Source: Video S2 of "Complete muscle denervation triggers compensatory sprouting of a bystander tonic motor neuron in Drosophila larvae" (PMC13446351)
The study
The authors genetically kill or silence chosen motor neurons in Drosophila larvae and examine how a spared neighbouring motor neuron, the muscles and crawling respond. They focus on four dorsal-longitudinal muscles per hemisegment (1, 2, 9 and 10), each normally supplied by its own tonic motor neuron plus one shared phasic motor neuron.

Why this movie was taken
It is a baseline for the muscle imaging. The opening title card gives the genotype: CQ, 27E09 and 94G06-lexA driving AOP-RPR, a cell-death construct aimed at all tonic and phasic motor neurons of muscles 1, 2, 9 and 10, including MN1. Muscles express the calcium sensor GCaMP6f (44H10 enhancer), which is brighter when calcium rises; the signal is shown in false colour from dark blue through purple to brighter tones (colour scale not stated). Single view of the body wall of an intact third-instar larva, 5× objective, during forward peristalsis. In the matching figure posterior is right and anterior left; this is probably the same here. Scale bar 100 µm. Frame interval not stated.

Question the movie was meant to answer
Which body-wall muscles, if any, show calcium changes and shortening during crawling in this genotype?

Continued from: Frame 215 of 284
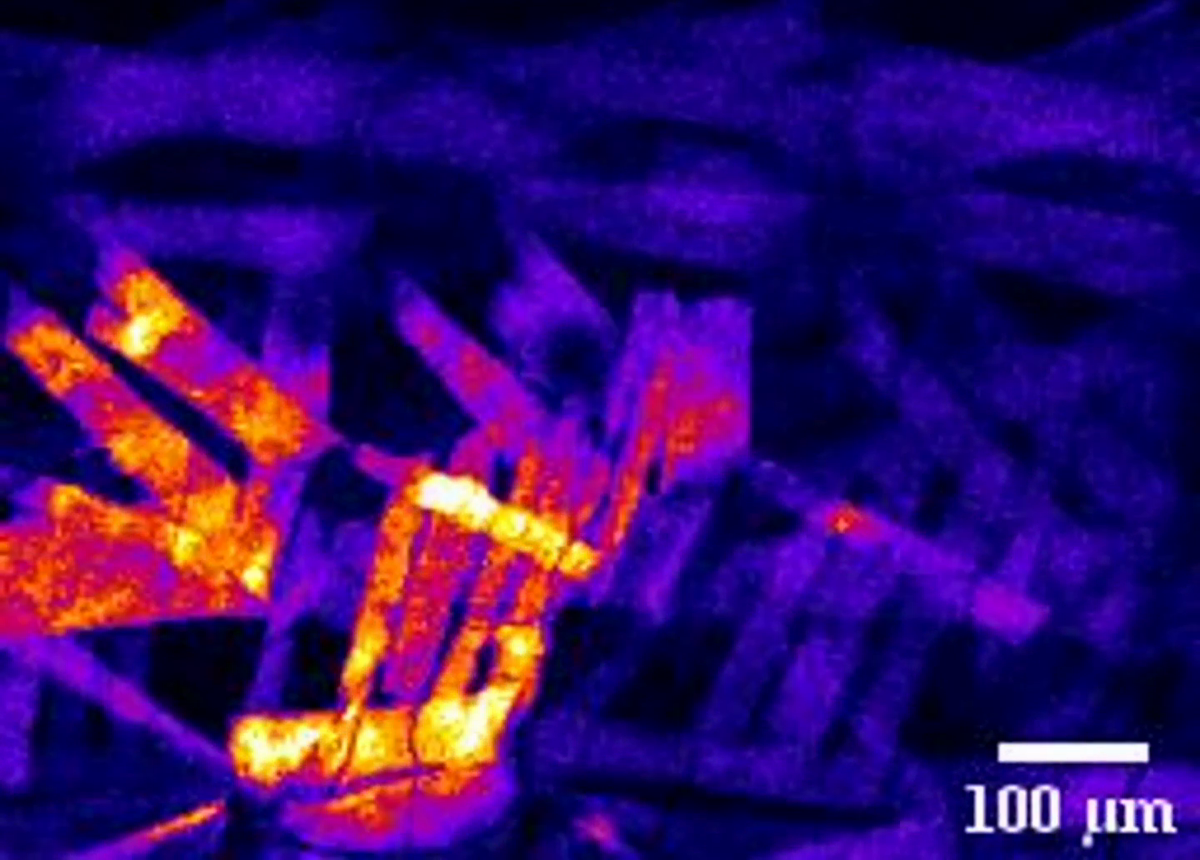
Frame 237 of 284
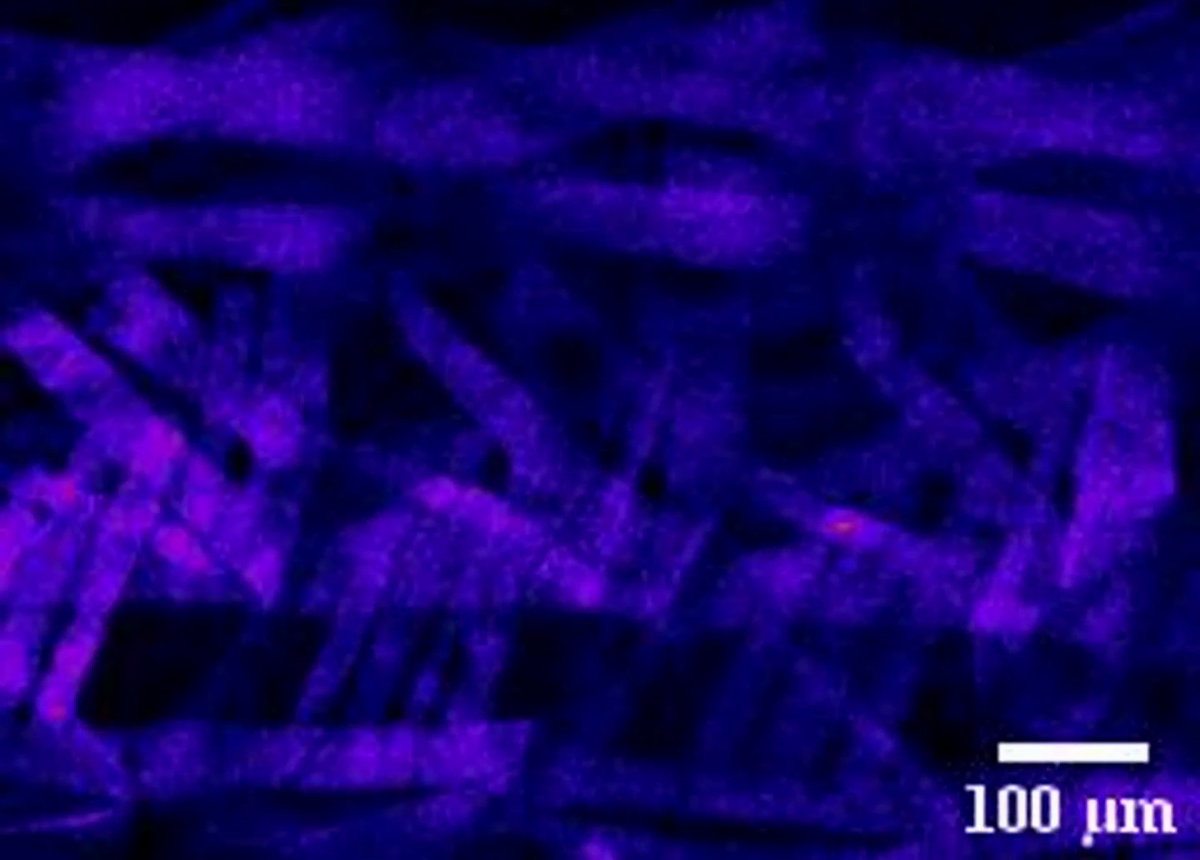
The forward wave leaves the marked segment, and its driven muscles relax. There, GCaMP6f fades in the transverse and slanted fibres together and last in the ventral longitudinal. This last fibre lengthens from roughly 185 to 270 µm as its signal falls, so motor drive has probably stopped and the sarcoplasmic reticulum is recovering calcium. Body-wall elasticity, internal pressure and pull from the still-active anterior segment probably stretch it back.

Anteriorly, transverse fibres join the bright obliques and lateral group, then all decline. This repeats the late transverse recruitment, but the ventral longitudinal outlasting its transverse neighbours means that the longitudinal-then-transverse handover I described is not a strict rule. In the posterior segment, already quiet, a broad steep fibre near the segment border brightens again to a moderate level; late weak drive or a change in its thickness or depth as the segment relaxes could do this.

Muscles 1, 2, 9 and 10 show no contraction throughout. Dorsal signal changes only slightly and in no shared direction: the posterior fibres dim, and the anterior lower strip loses the small gain it made beside its active obliques. Lost motor input remains the best explanation.

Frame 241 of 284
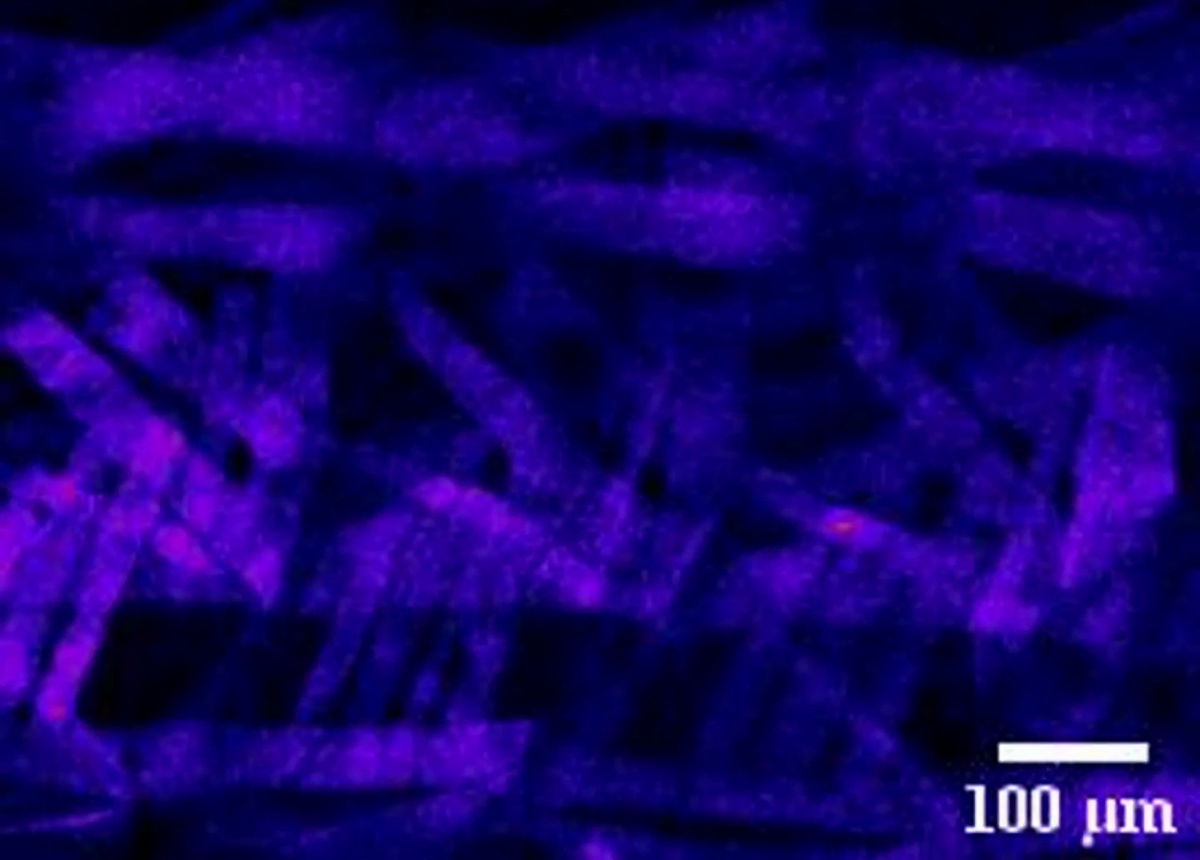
The muscles did not visibly change over this interval. The anterior obliques and transverse fibres keep the highest GCaMP6f signal, so the wave's last muscles in view have probably not returned to rest; the marked segment's ventral longitudinal fibre stays long and only moderately bright, and muscles 1, 2, 9 and 10 remain dim and unshortened. The speckle inside the fibres repeats too, so this is most likely one recorded image shown again, not relaxation halted partway.

A small bright spot remains at the dorsal end of the posterior segment's slanted fibre. That is where this fibre was brightest during the wave, so the spot is probably what is left of that signal, and without a matching rise along the rest of the fibre it does not look like a new motor burst.

The case for lost motor input still rests on the completed wave, and this interval adds nothing to it.

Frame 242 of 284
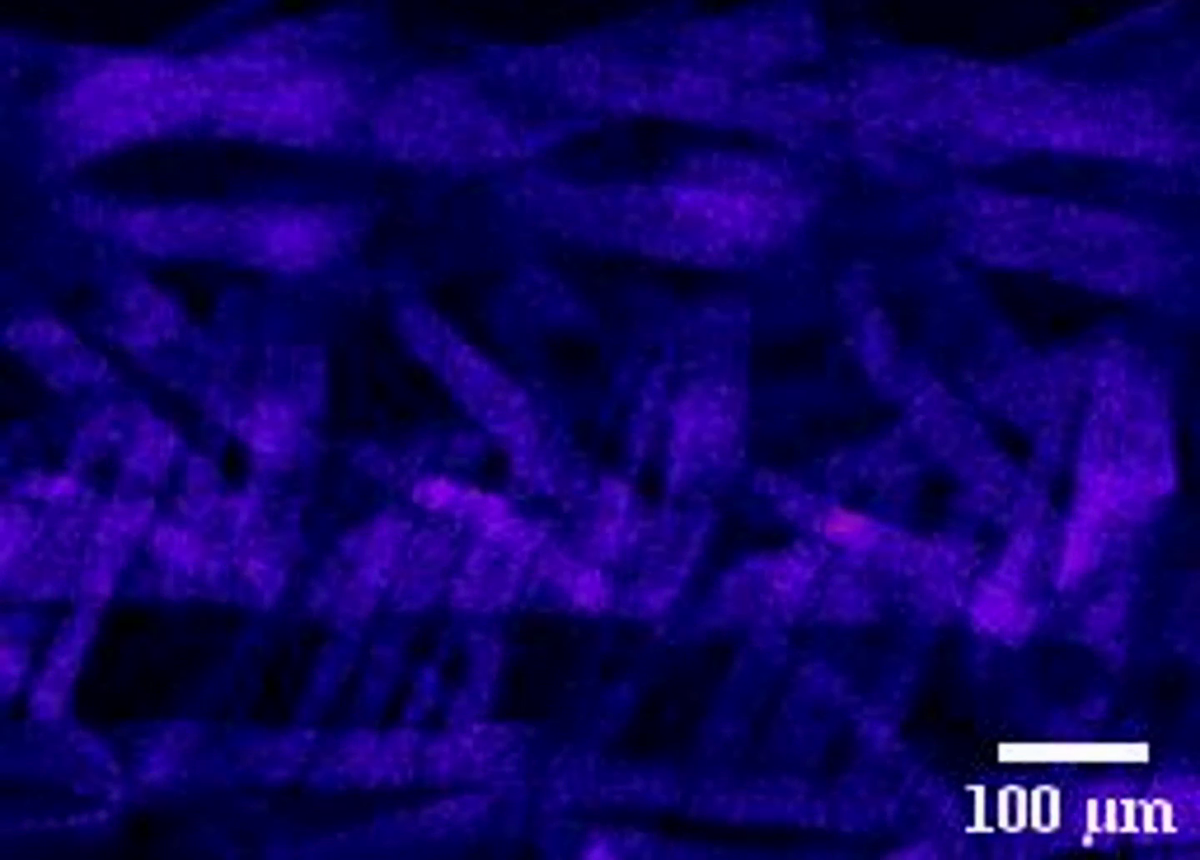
The most anterior muscles now lose much of their remaining calcium, so motor drive there has probably ended and the sarcoplasmic reticulum is taking calcium back up. GCaMP6f falls in the obliques, the lateral group and the transverse fibres together, bringing them close to their posterior counterparts, and the marked segment's ventral longitudinal fibre dims a little further without clearly changing length. This is a new recorded image, so the drop appears as one step and its speed cannot be read.

In the marked segment, the broad steep fibre near the segment border begins to brighten without shortening, as its posterior counterpart did earlier. That order, tail before head, follows the wave that has just passed. A change in thickness or depth as each segment relaxes could explain it, as could weak late drive; the broad lateral fibres do not join in. The small bright spot on the posterior slanted fibre persists but weakens.

Muscles 1, 2, 9 and 10 show no clear calcium rise or shortening as the wave's last active segment quiets, leaving no sign of delayed dorsal recruitment.

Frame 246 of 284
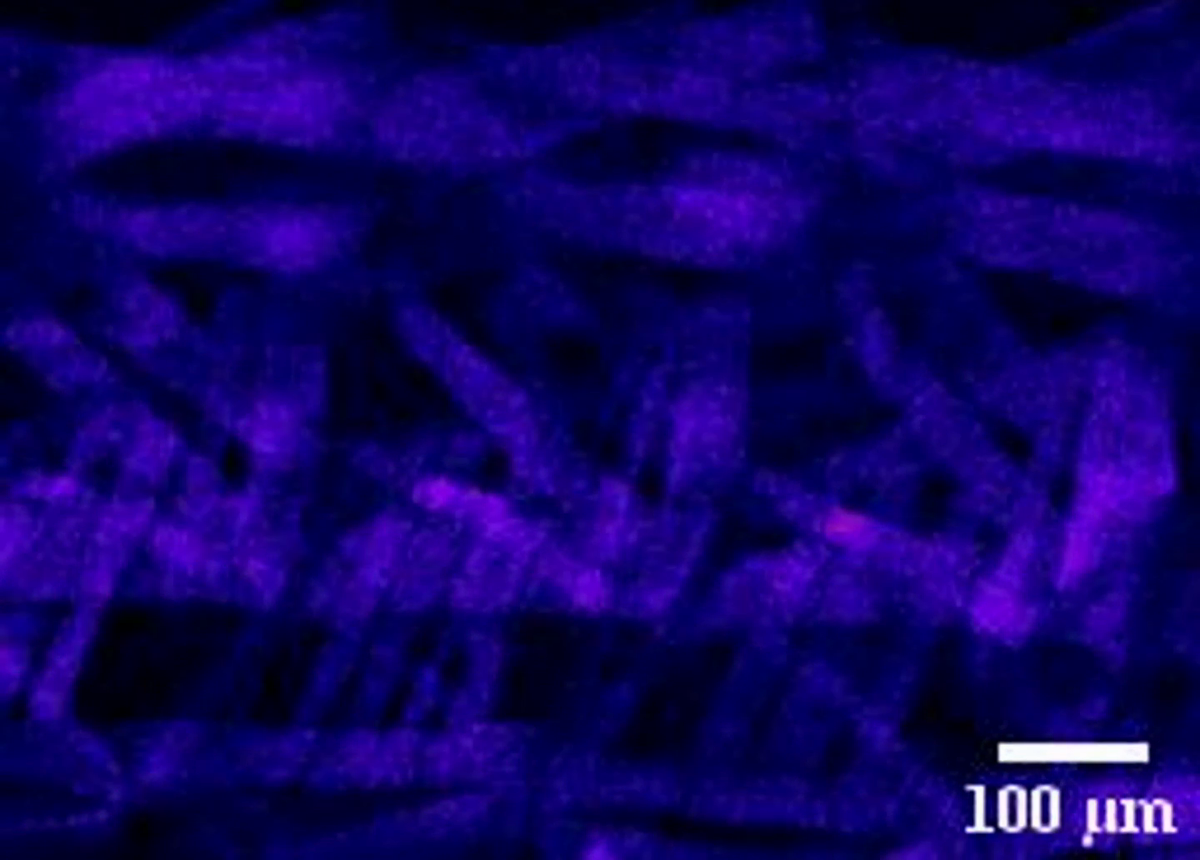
The muscles did not visibly change over this interval. The anterior obliques and transverse fibres hold the low GCaMP6f signal they had just fallen to, the ventral longitudinal fibre keeps its relaxed length, and the dorsal fibres neither brighten nor shorten. The speckle within the fibres repeats, so this is almost certainly the same recorded image shown again. It therefore cannot show whether calcium recovery is complete or how long the larva rests between waves.

With most lateral muscles now dim again, the dorsal fibres' faint signal matches or exceeds that of several relaxed neighbours, including the broad lateral groups. The dorsal fibres therefore probably do contain working sensor, which makes missing GCaMP6f a less likely reason for their silence during the wave, although depth and fibre thickness also affect brightness. The small bright spot on the posterior slanted fibre stays local and gives no sign of a new motor burst.

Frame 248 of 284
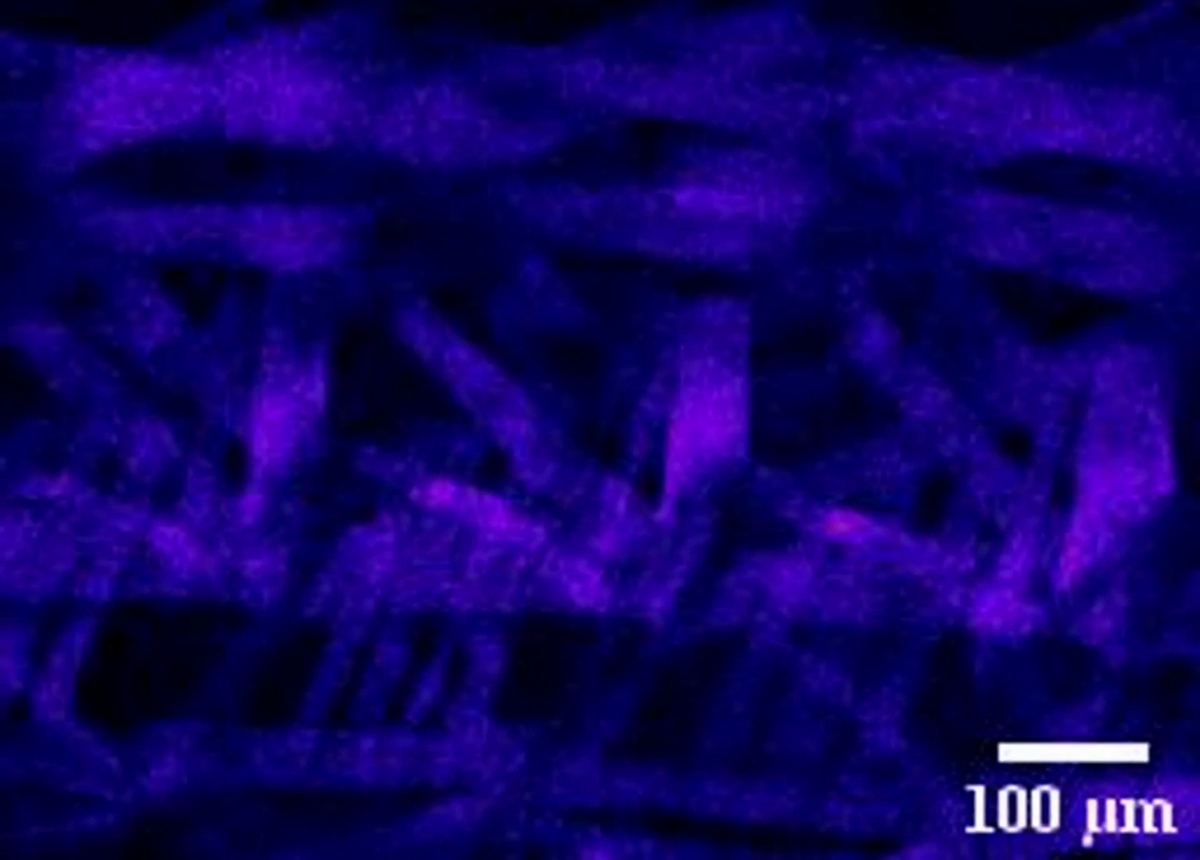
The anterior lateral muscles lose more of their residual calcium, so recovery after the wave was still under way there. GCaMP6f falls in the thinner obliques, part of the broad lateral group and a transverse fibre of the anterior segment.

The broad, steep fibre near the segment border does the opposite. It brightens further in the marked segment and now also in the anterior one, with no clear shortening, while its posterior counterpart holds the raised level it reached earlier. Across the three segments the steep fibres have therefore brightened from tail to head, each after its own segment's lateral muscles relaxed. A change in fibre thickness or depth as the body wall settles would follow the wave in this way, and so would weak late motor drive; the frames do not separate them. The posterior bright spot persists without spreading along its fibre.

Muscles 1, 2, 9 and 10 show no clear calcium rise or shortening. Without a convincing new wave, this adds little to the earlier evidence for lost drive.

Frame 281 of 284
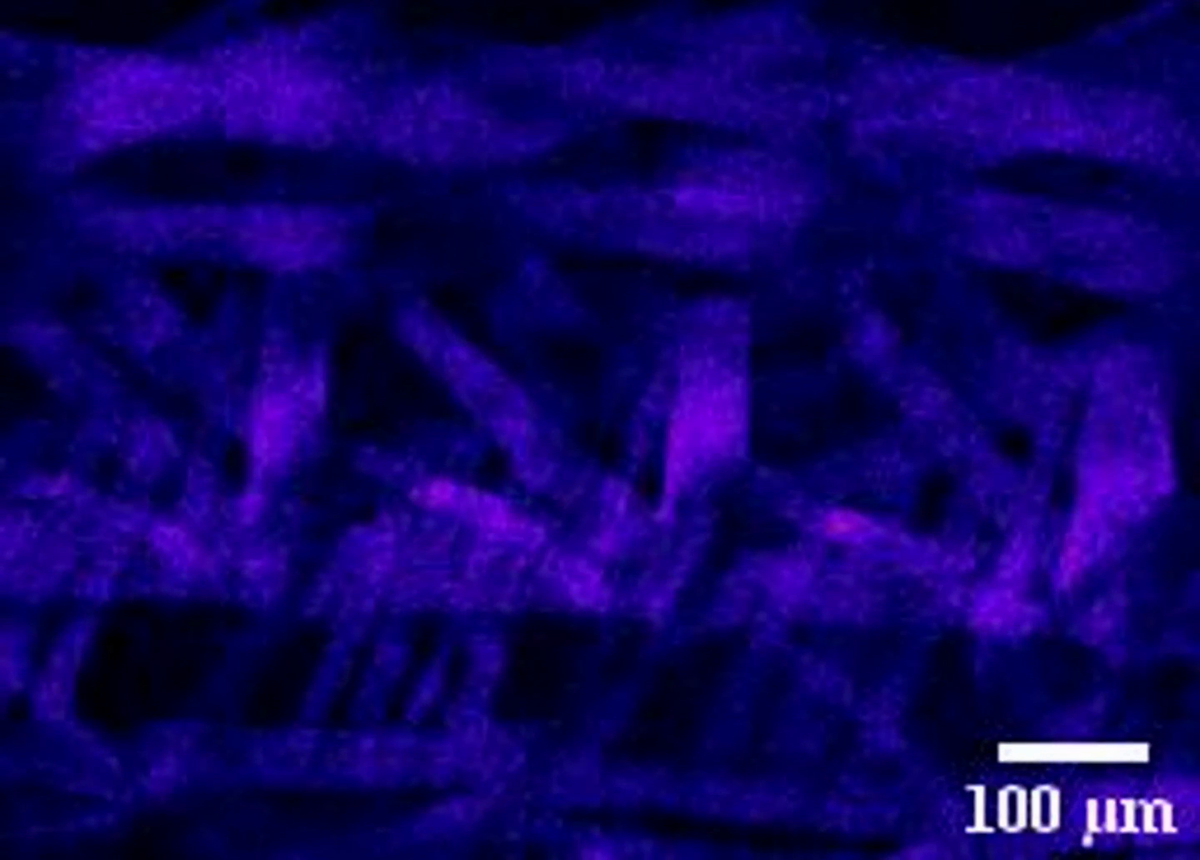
The muscles did not visibly change over this interval. The steep fibres at the segment borders keep their moderate GCaMP6f signal, the posterior bright spot stays confined to part of its fibre, and muscles 1, 2, 9 and 10 stay dim at the same length. The speckle within the fibres repeats throughout, so the movie almost certainly ends on one held image. It cannot show whether the larva is resting or about to start another wave, and the tail-to-head brightening of the steep fibres stays unresolved between a change in thickness or depth and weak late drive.

The authors' verdict, "All four muscles inactive", therefore rests here on one completed wave in one larva. That wave supports it, because lateral and ventral muscles gained calcium and some shortened while the dorsal group did neither. Lost motor input is the likely cause, but neuron death is not visible, and overlapping layers could hide a weak response in one fibre.

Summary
Central circuits drive forward crawling by recruiting motor neurons segment by segment. Each recruited muscle gains calcium, shortens and then relaxes as its sarcoplasmic reticulum takes calcium back. Reaper was aimed at every motor neuron of muscles 1, 2, 9 and 10; ventral and transverse muscles probably kept theirs, and dorsolateral neighbours may have lost part of theirs. Frames 51–104 are a held identification image and carry no dynamics. From frames 115 to 132 calcium built up in the posterior segment and in a ventral fibre at its posterior edge as the wave approached. By frame 167 the posterior lateral muscles were strongly active. By frame 198 the marked segment had taken over, its ventral longitudinal fibre shortening by about a fifth and its broad lateral group by about an eighth. Its transverse muscles followed by frame 215 as the next anterior segment brightened. By frame 237 the ventral longitudinal had re-lengthened from about 185 to 270 µm, and anterior calcium was still falling at frame 248. The dorsal muscles neither gained clear calcium nor visibly shortened. Recorded images repeat, so real speeds cannot be read.

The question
The movie answers this clearly for the muscles as a group, but only partly for each fibre. Lateral obliques, the broad lateral group, transverse muscles and a ventral longitudinal fibre all showed calcium changes (frames 167–237); the lateral group and ventral longitudinal clearly shortened (167–215). Muscles 1, 2, 9 and 10 showed neither response through the rise and fall of their own segment's obliques (198–237), and their posterior counterparts also stayed dim. In normal larvae muscles 2 and 10 fire before the lateral group, 9 with it and 1 slightly later [PMC6994239], so one full passage covers all four. A lower dorsal strip of the anterior segment brightened slightly beside its active obliques (about 206–228) without shortening, perhaps from neighbouring light. This supports "All four muscles inactive", but from one wave in one larva. Overlapping layers could hide a weak response, and neuron death was not seen.

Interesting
1. The wave crossed three segments although the dorsal muscles stayed silent (167–237). Forward propagation therefore probably does not need dorsal contraction or its sensory feedback, in line with work showing that waves persist, though altered, without sensory input [PMC3616270]. I am fairly confident that it passed, but less so that it was normal. Wave speed and segment delays should be compared with controls, with and without proprioceptor silencing.

2. Just before the wave, the large obliques and narrow lateral fibres of two segments dimmed together (150–161) while the broad lateral group and ventral longitudinals brightened. A depth shift is my first guess, a shared pause in drive to the outer fibres my second; confidence is low. Volumetric imaging with a calcium-insensitive reference in the muscle would separate them.

3. Transverse muscles followed the lateral group, yet the marked segment's ventral longitudinal outlasted its transverse neighbours (198–237). Motor neurons may stop on different schedules, or this fibre may clear calcium slowly. I am fairly sure of the order in this wave, but not of the cause. Paired motor-neuron and muscle calcium imaging with known timing could separate these possibilities.

4. Steep fibres near the segment borders brightened moderately after the wave, from tail to head (about 228–248). This could be weak late drive or thickening and depth change on relaxation. I am fairly sure of the order, and the same reference signal would test the cause.

